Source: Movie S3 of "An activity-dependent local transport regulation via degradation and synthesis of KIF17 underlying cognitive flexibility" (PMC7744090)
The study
The authors use cultured mouse hippocampal neurons, and mice, to test how neuronal activity affects the amount and movement of KIF17, a kinesin motor found in dendrites, and what the 3' untranslated region (3'UTR) of its mRNA does.

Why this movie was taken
Neurons (about DIV 21 to 24) carry Kaede-KIF17(-)3'UTR, the fluorescent protein Kaede joined to the KIF17 3'UTR without KIF17 coding sequence. A 405-nm laser first converts existing Kaede from green to red, so later green signal is used to report newly made Kaede; the grey signal here is presumably this green channel (not labelled). Dendrites were cut off by laser, by the methods 30 to 60 µm from the cell body, and the culture was stimulated with NMDA (50 µM, 5 min). Single panel; the green rectangle marks a bleached region. Confocal, 37°C, about 60.9 min in all; no printed clock, exact frame interval unsure (methods: 1.5 to 3.5 min; some file frames are repeats). Scale bar 20 µm.

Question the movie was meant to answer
Does the Kaede signal change in isolated dendrites after NMDA, and if so when and where, inside and outside the bleached region?

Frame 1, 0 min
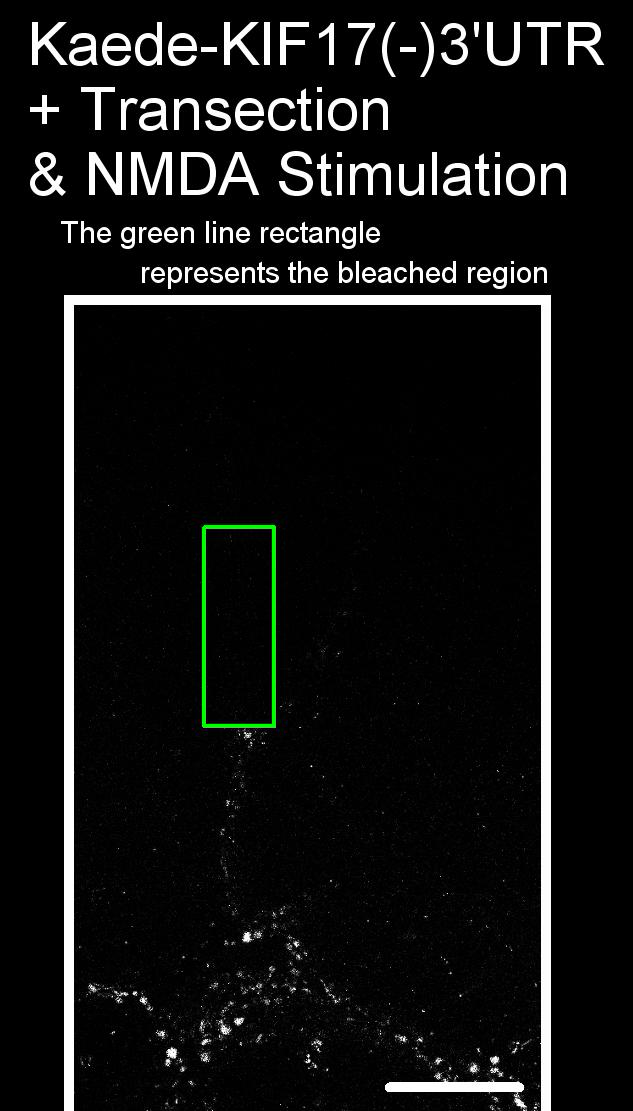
The dendrite of a mature hippocampal neuron is being tested for its ability to make protein without its cell body. Dendrites hold ribosomes and selected mRNAs, often directed there by 3'UTR sequences, so they can translate near synapses. Here the KIF17 3'UTR is attached to Kaede, so the reporter tests what the RNA sequence does without the motor itself. NMDA opens its receptors and admits calcium, which is known to alter dendritic translation. Transection removes the somatic supply of mRNA and protein. Since conversion removes pre-existing green Kaede, a later rise in this channel would suggest local synthesis, provided that incomplete conversion and spread of old Kaede from neighbouring stretches are excluded.

At the start, the bleached stretch and the territory beyond it hold almost no detectable green Kaede, giving a low baseline. Sparse puncta continue along a thin process from the rectangle's lower edge to a brighter, branching area, probably the proximal arbor or cell body, though the cut itself cannot be identified. These puncta may be unconverted Kaede, protein made since conversion, or autofluorescent lysosomes; one frame cannot distinguish them. Nor does it show whether NMDA has already been applied.

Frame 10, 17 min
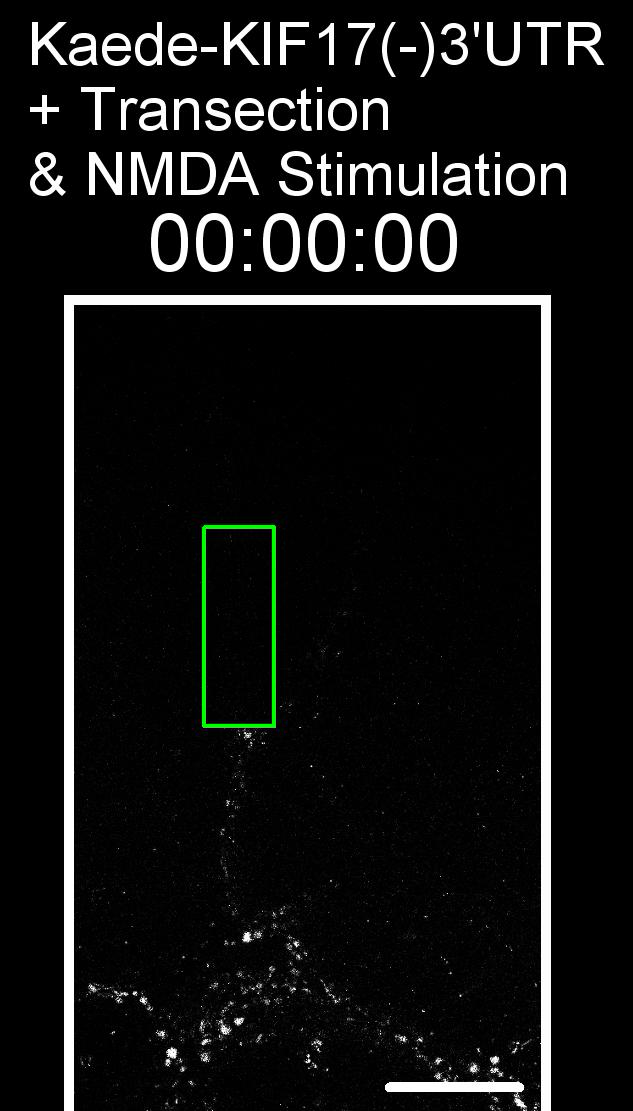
The neuron has not had time to respond: this frame's own clock reads 00:00:00, so the 17-minute label does not describe elapsed biology. Every punctum, down to the faintest specks beyond the bleached stretch, matches the opening image, which means the same exposure is being held rather than a dendrite that stayed unchanged for 17 minutes. The lack of new green Kaede is therefore not evidence that the isolated dendrite failed to translate the reporter, nor that its existing protein is immobile.

What this gives is the reference state: a nearly empty bleached segment, with puncta remaining in the process just below it and in the brighter branching area. The clock's zero is not tied on screen to conversion, transection or NMDA, so whether the receptors have already been activated remains open. Any later rise should be timed from this clock.

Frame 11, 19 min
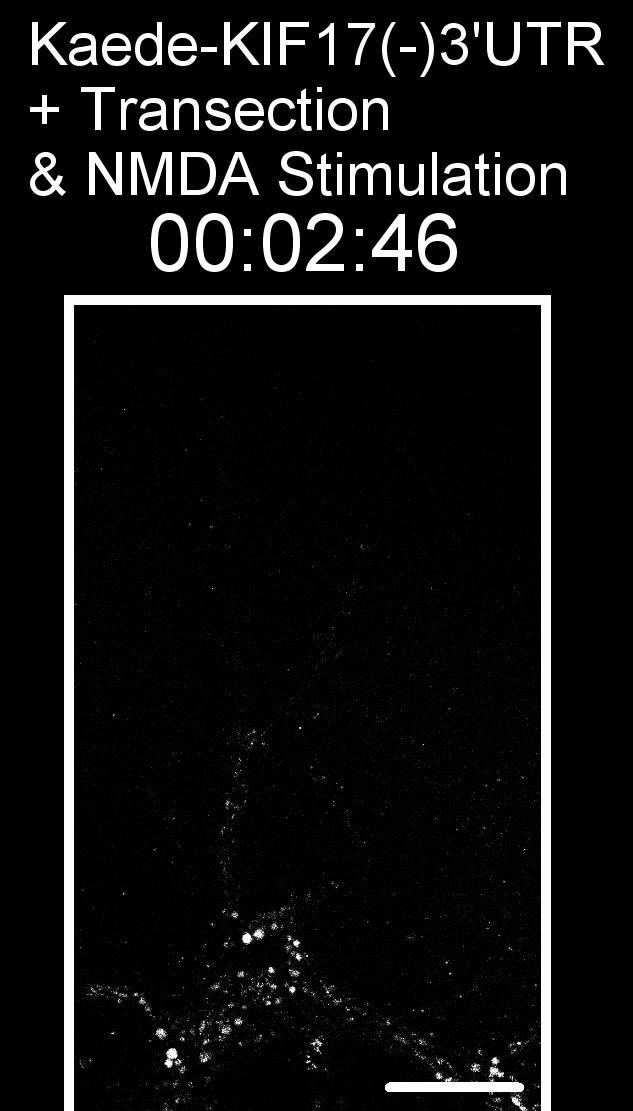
The isolated dendrite shows no clear rise in green Kaede during the first 2 min 46 s on the movie's clock. The stretch that was inside the rectangle, no longer outlined, remains almost empty, with specks no stronger than the surrounding noise. That does not argue against translation: ribosomes could finish Kaede chains within minutes, but the protein must then fold, assemble and mature its chromophore before it fluoresces, so a visible signal should lag synthesis.

Outside it, the cluster just below the bleached stretch looks dimmer and more diffuse, which a small focus shift or movement of its contents could explain. A faint trail of puncta runs obliquely beside the bleached stretch. It was already hinted at in the reference frame, so it is probably a neighbouring branch rather than new protein. The large round puncta in the proximal arbor mostly keep their places, which fits lysosomes or trapped Kaede better than freely diffusing reporter.

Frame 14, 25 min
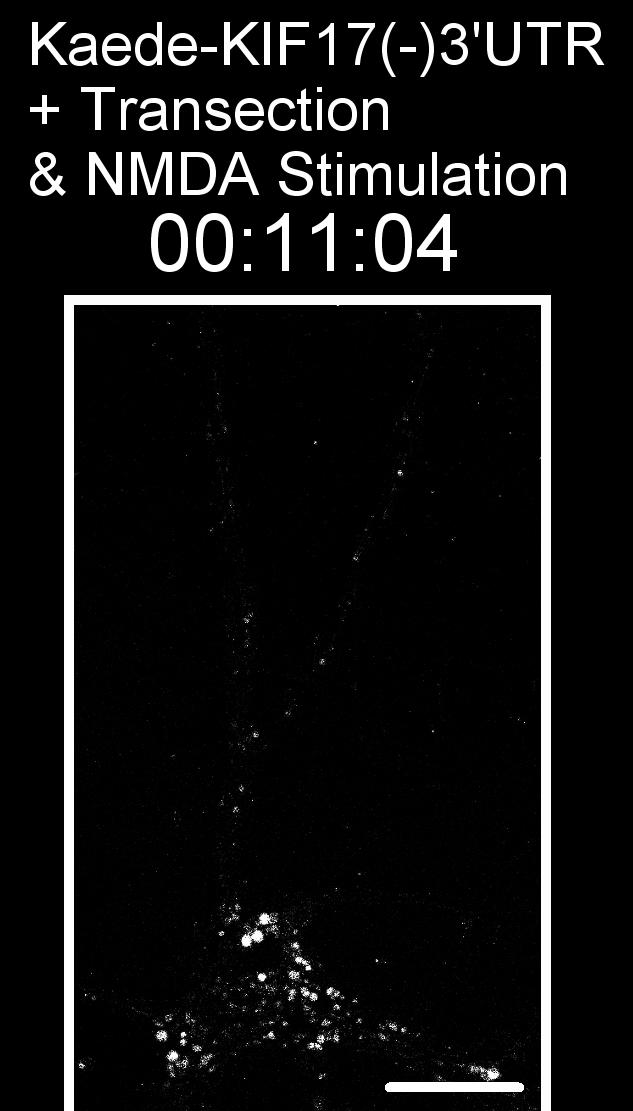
Green signal now runs along both arms of the dendritic fork, including the formerly near-empty bleached stretch, where locally made Kaede would be of most interest. Faint puncta show at 5:32 in the proximal part of the left arm, inside that stretch; by 8:18 both arms appear along their whole length, and they barely change by 11:04. This outward order is what spread from the cell body would give, but the stem that feeds both arms loses nearly half its signal between 5:32 and 8:18, so delivery through it is a poor explanation. Synthesis is also uncertain, because translation and chromophore maturation should build signal more gradually.

Over the same step, the fine processes flanking the arbor fade, its large puncta look rearranged, and an isolated spot appears between the arms, so a tilted shift in focus probably contributes. New Kaede could still be present, but this step cannot measure it. The puncta in the arms hold position from 8:18 to 11:04, fitting anchored organelles or local protein accumulations rather than rapid transport. The oblique trail I called a neighbouring branch now looks like the other arm of this fork.

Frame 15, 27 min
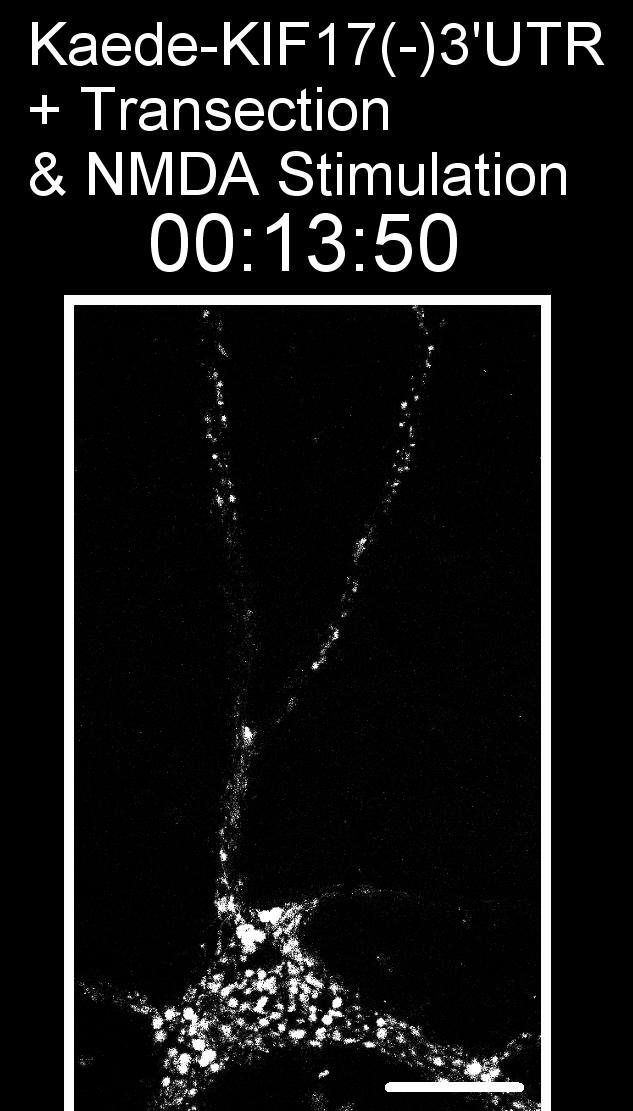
Green Kaede signal rises abruptly across the neuron, about 4- to 7-fold in the distal arms, the proximal right arm, their shared stem and the cell body, between 11:04 and 13:50. The proximal left arm, where the outline lay, gains only about 1.5-fold, although it was as bright as its neighbours at 11:04. A general change in exposure would have lifted it equally. The result fits new reporter appearing everywhere except the bleached, possibly damaged stretch. It would also fit older Kaede spared outside that stretch and now brought into focus.

Focus has changed: the cell body's puncta no longer match their earlier arrangement, and basal processes that had faded return to view. The stem offers a fairer comparison, because it already showed resolved puncta at 0:00. It now holds many more and is nearly four times as bright, so a real gain, probably from NMDA-driven synthesis, is likely beneath the focus change, though its speed cannot be trusted. Spread from the soma is a poor explanation for the left arm, whose distal part brightens across the faint stretch.

The area I called proximal arbor is now clearly a cell body giving rise to dendrites. Its packed puncta resemble lysosomes or Kaede aggregates, whereas the stem also carries finer, more diffuse signal. The transection site is still not identifiable; the faint stretch of the left arm is only a candidate.

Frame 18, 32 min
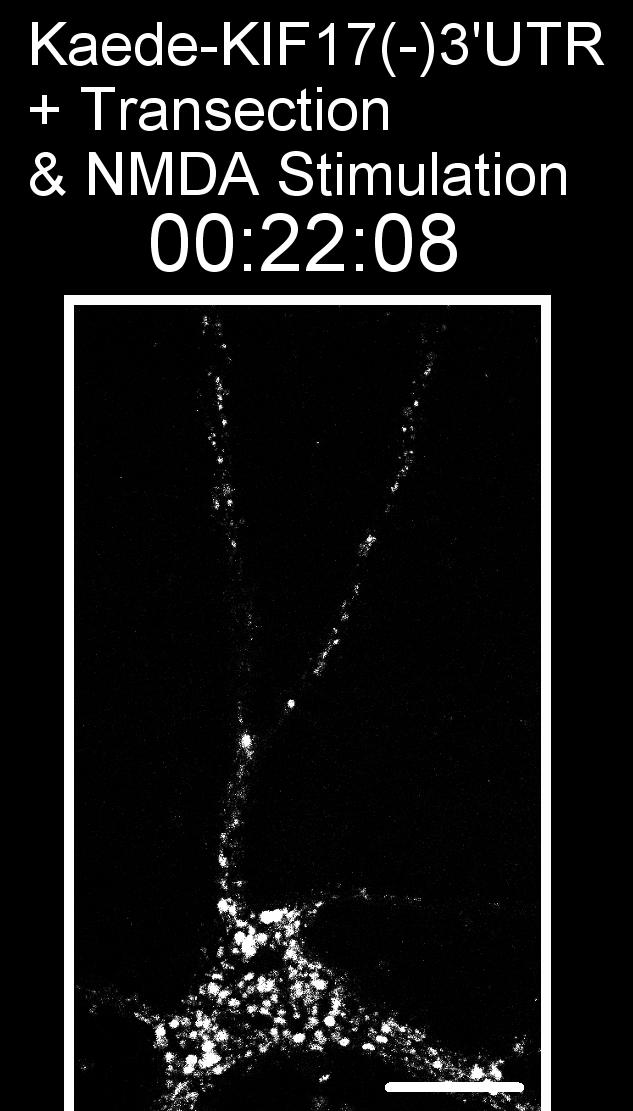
The neuron holds its raised green Kaede signal but adds no clear further increase over these 8 min 18 s. Continued strong translation should keep lifting the signal in both arms as chromophores mature. Instead, the left arm slips by about a tenth and the distal right arm ends slightly dimmer, so the earlier jump was not the start of steady synthesis. A short burst whose product persists, a focus change, or both would give this plateau, and slow production offset by photobleaching or degradation remains possible. The bleached proximal stretch of the left arm keeps only its weak haze.

Most puncta in the arms keep their order and spacing, shifting only slightly, so they behave as anchored or confined structures, probably lysosomes or Kaede aggregates, rather than as long-range cargo. At the base of the right arm, patchy signal resolves by 19:22 into one compact punctum that then stays put, while the stretches beside it fade. Local clustering, early beading after injury or NMDA, or a slight tilt could do this. That gap and the faint left stretch both lie at a plausible cutting distance from the soma, but neither is identifiable as the cut.

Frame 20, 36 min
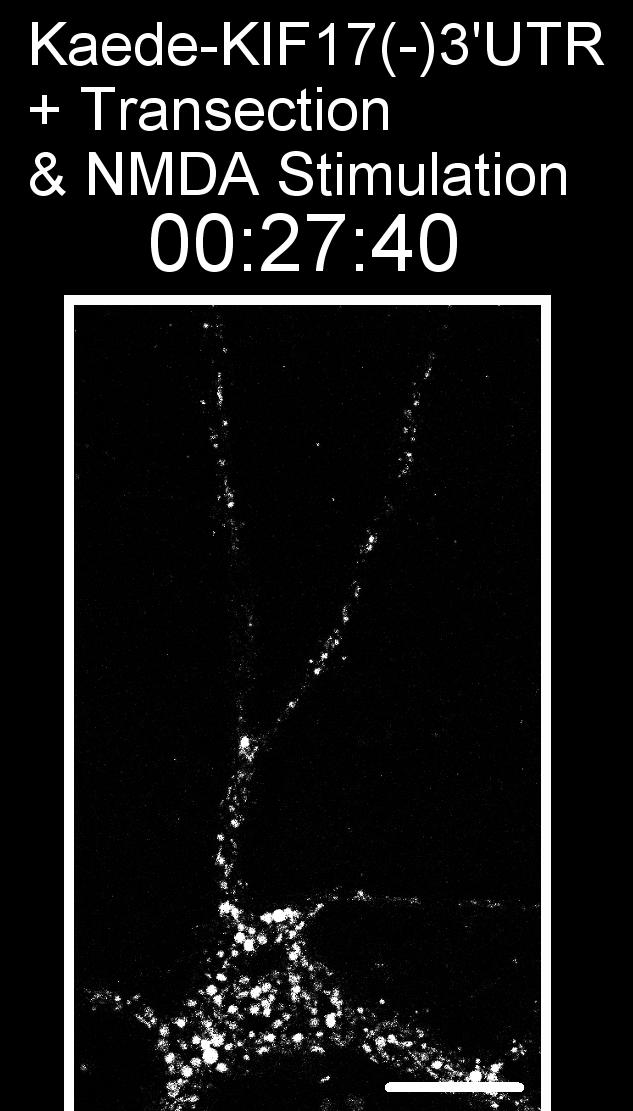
The neuron still shows no net gain in green Kaede. Both arms hold nearly steady to 24:54, then by 27:40 their distal stretches look thinner and sparser, the opposite of what accumulating reporter should do. Loss of Kaede is not the simplest reading: over the same step the process leaving the soma sideways becomes clearer, and the cell body's packed puncta look more separated and rearranged. The focal plane has probably shifted again, so slow synthesis, degradation or bleaching could all be hidden beneath it.

The compact punctum at the base of the right arm dims, while faint signal now bridges much of the gap between the fork and that arm. This weakens my earlier suggestions of beading and of a cut there, although faint continuity cannot exclude a cut. The left arm's proximal stretch stays faint. Many larger puncta keep their order along both arms, still fitting confined organelles or aggregates better than sustained directed transport.

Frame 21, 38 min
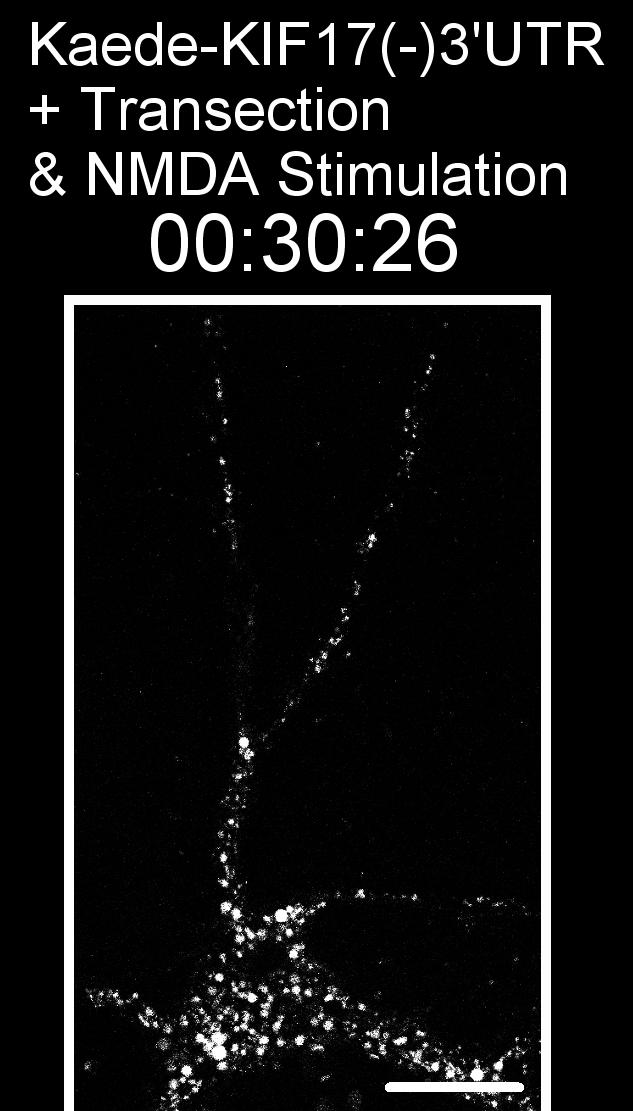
The dendritic arms again show no net gain in green Kaede by 30:26. The left arm beyond the faint stretch loses about a fifth of its signal, keeping fewer, more separate puncta, and the cell body dims by about a sixth, while the stem and the right arm stay about level. A lack of rise need not mean idle ribosomes. In other neurons, NMDA-driven calcium entry can slow peptide elongation through eEF2 phosphorylation while translation of some dendritic mRNAs, such as that of αCaMKII, increases [PMC3918593], but nothing here shows whether that applies to this reporter.

The process leaving the soma sideways gains puncta along its outer part, and those in the stem and at the fork look rounder and crisper. Delivery from the soma could add to that process, but the cell body's puncta change appearance in the same step, so the drift in focus probably continues. With the stem's finer haze now less evident, my earlier reading of diffuse signal there is weaker; some may have been out-of-focus puncta. The larger puncta in both arms still keep their order, fitting confined organelles or aggregates.

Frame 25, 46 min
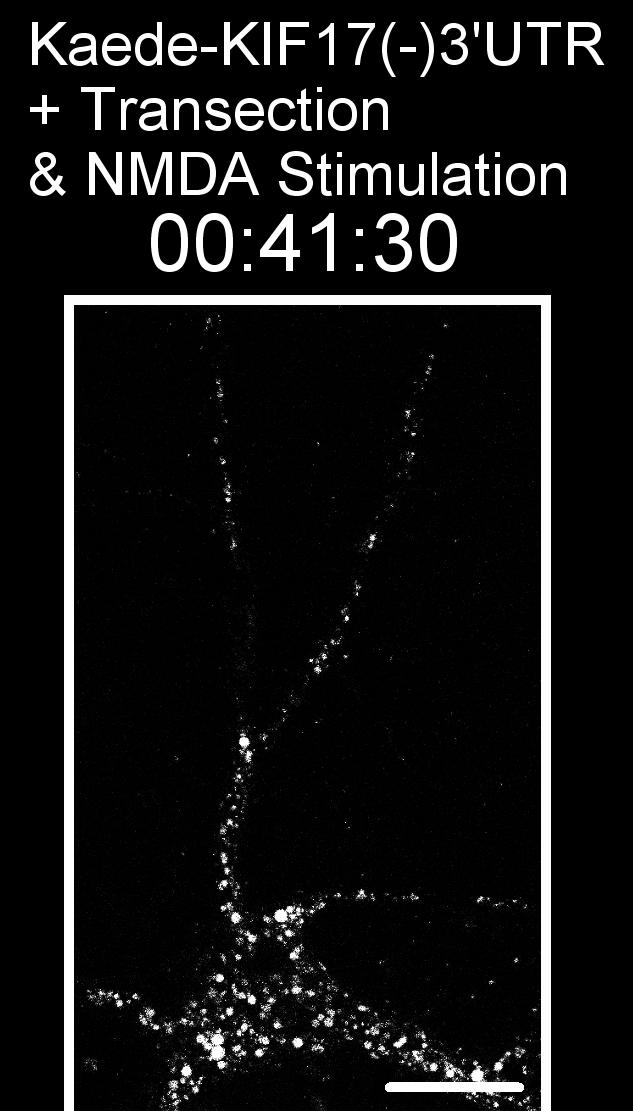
The distal arms lose more green Kaede signal and then level off, with no progressive gain inside or outside the bleached stretch. Beyond that stretch the left arm is about a third dimmer at 35:58 than at 30:26, having lost more than half since 24:54. It partly recovers by 38:44, and at 41:30 remains nearly a fifth below its 30:26 level. The distal right arm and the cell body follow the same course, whereas the stem and fork change by about a tenth or less. Degradation or bleaching throughout the cell should have dimmed the stem too, so drifting focus is the likelier main cause, although local loss of Kaede is possible. Strong, continuing accumulation of reporter is not supported, but slow chromophore maturation or loss balancing synthesis could hide some.

The larger puncta can be matched along both arms throughout. Free Kaede, even as its tetramer, should spread over tens of micrometres in this time and fill the shaft smoothly. The stretches between puncta instead stay nearly dark, so soluble reporter is probably scarce or below the display threshold, and the signal is mostly in confined organelles or aggregates. The cell body's central puncta thin out without a matching gain in the arms, which also fits a focus change better than export.

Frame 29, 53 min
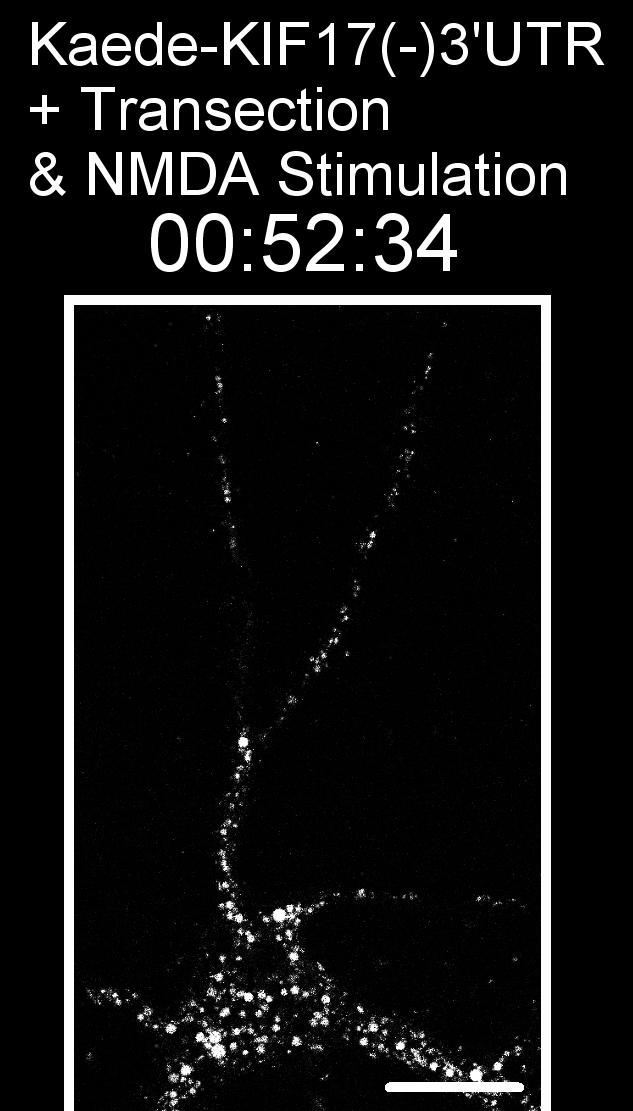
The dendritic arms again reach a plateau instead of building up green Kaede. The distal parts of both arms brighten by roughly a third around 47:02 to 49:48 and return by 52:34 to about their 41:30 level. The cell body brightens briefly too, but the fork, the proximal right arm and the bleached proximal stretch of the left arm stay level. A rise that reverses within minutes and spares the segments in between is more likely a small focus change than synthesis. A brief NMDA exposure could have driven an early burst of translation whose stable product simply persisted, so this plateau argues against sustained synthesis rather than against any synthesis. The abrupt early steps still cannot by themselves establish such a burst.

The larger puncta keep their order in both arms, shifting by roughly a micrometre or less, which again fits confined lysosomes or aggregates. Fast cargo could cross between frames unseen. In the cell body, puncta look denser through the middle of the interval and more separated by 52:34, without a lasting gain in the arms; small focus changes or local organelle rearrangement explain this better than export.

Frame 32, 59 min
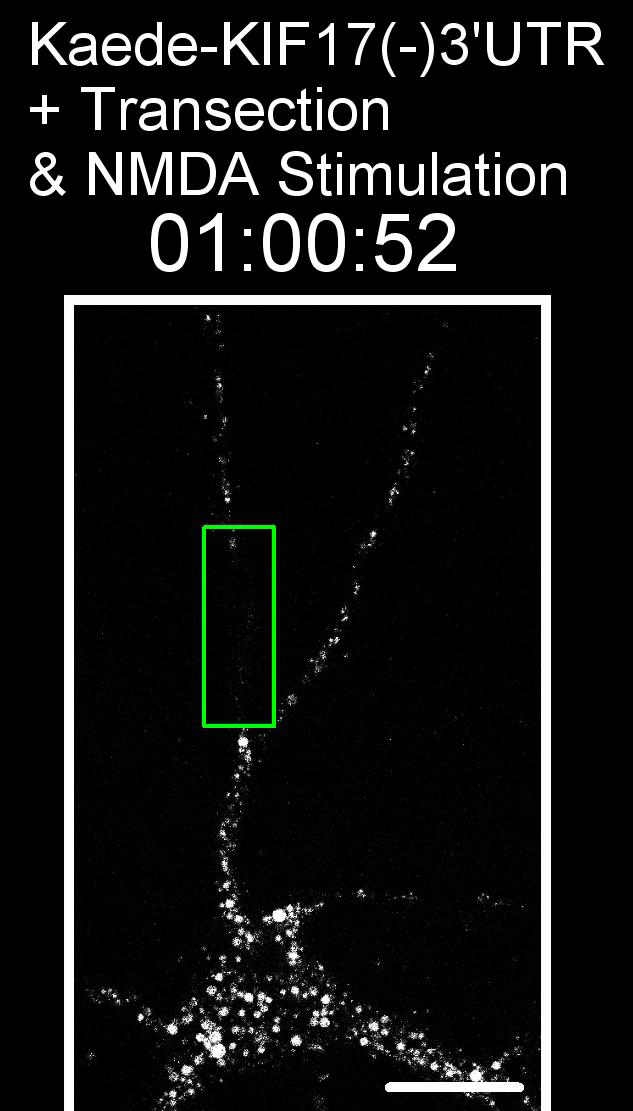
The neuron ends the hour with no further rise in green Kaede. From 52:34 to 1:00:52 both arms stay level, their larger puncta keep their order, and the cell body's puncta change little.

The returning outline confirms that the bleached region is the faint proximal stretch of the left arm, about 29 µm long. The weak signal that entered it by 8:18 never developed into the rows of puncta seen on either side: its haze was strongest around 16:36, then fell by more than half and has stayed there. Near the distal edge one punctum persists without moving further in. Freely mobile Kaede should have refilled such a length of continuous dendrite, so the neighbouring signal is probably confined in aggregates or organelles, or passage is blocked. This stretch begins just beyond the fork and spans a plausible cutting distance, so injury could have stopped both entry and local translation.

The distal signal without visible filling of the gap fits local synthesis beyond it better than supply from the soma. Pre-existing Kaede brought into focus by the abrupt early shifts remains a possible contributor.

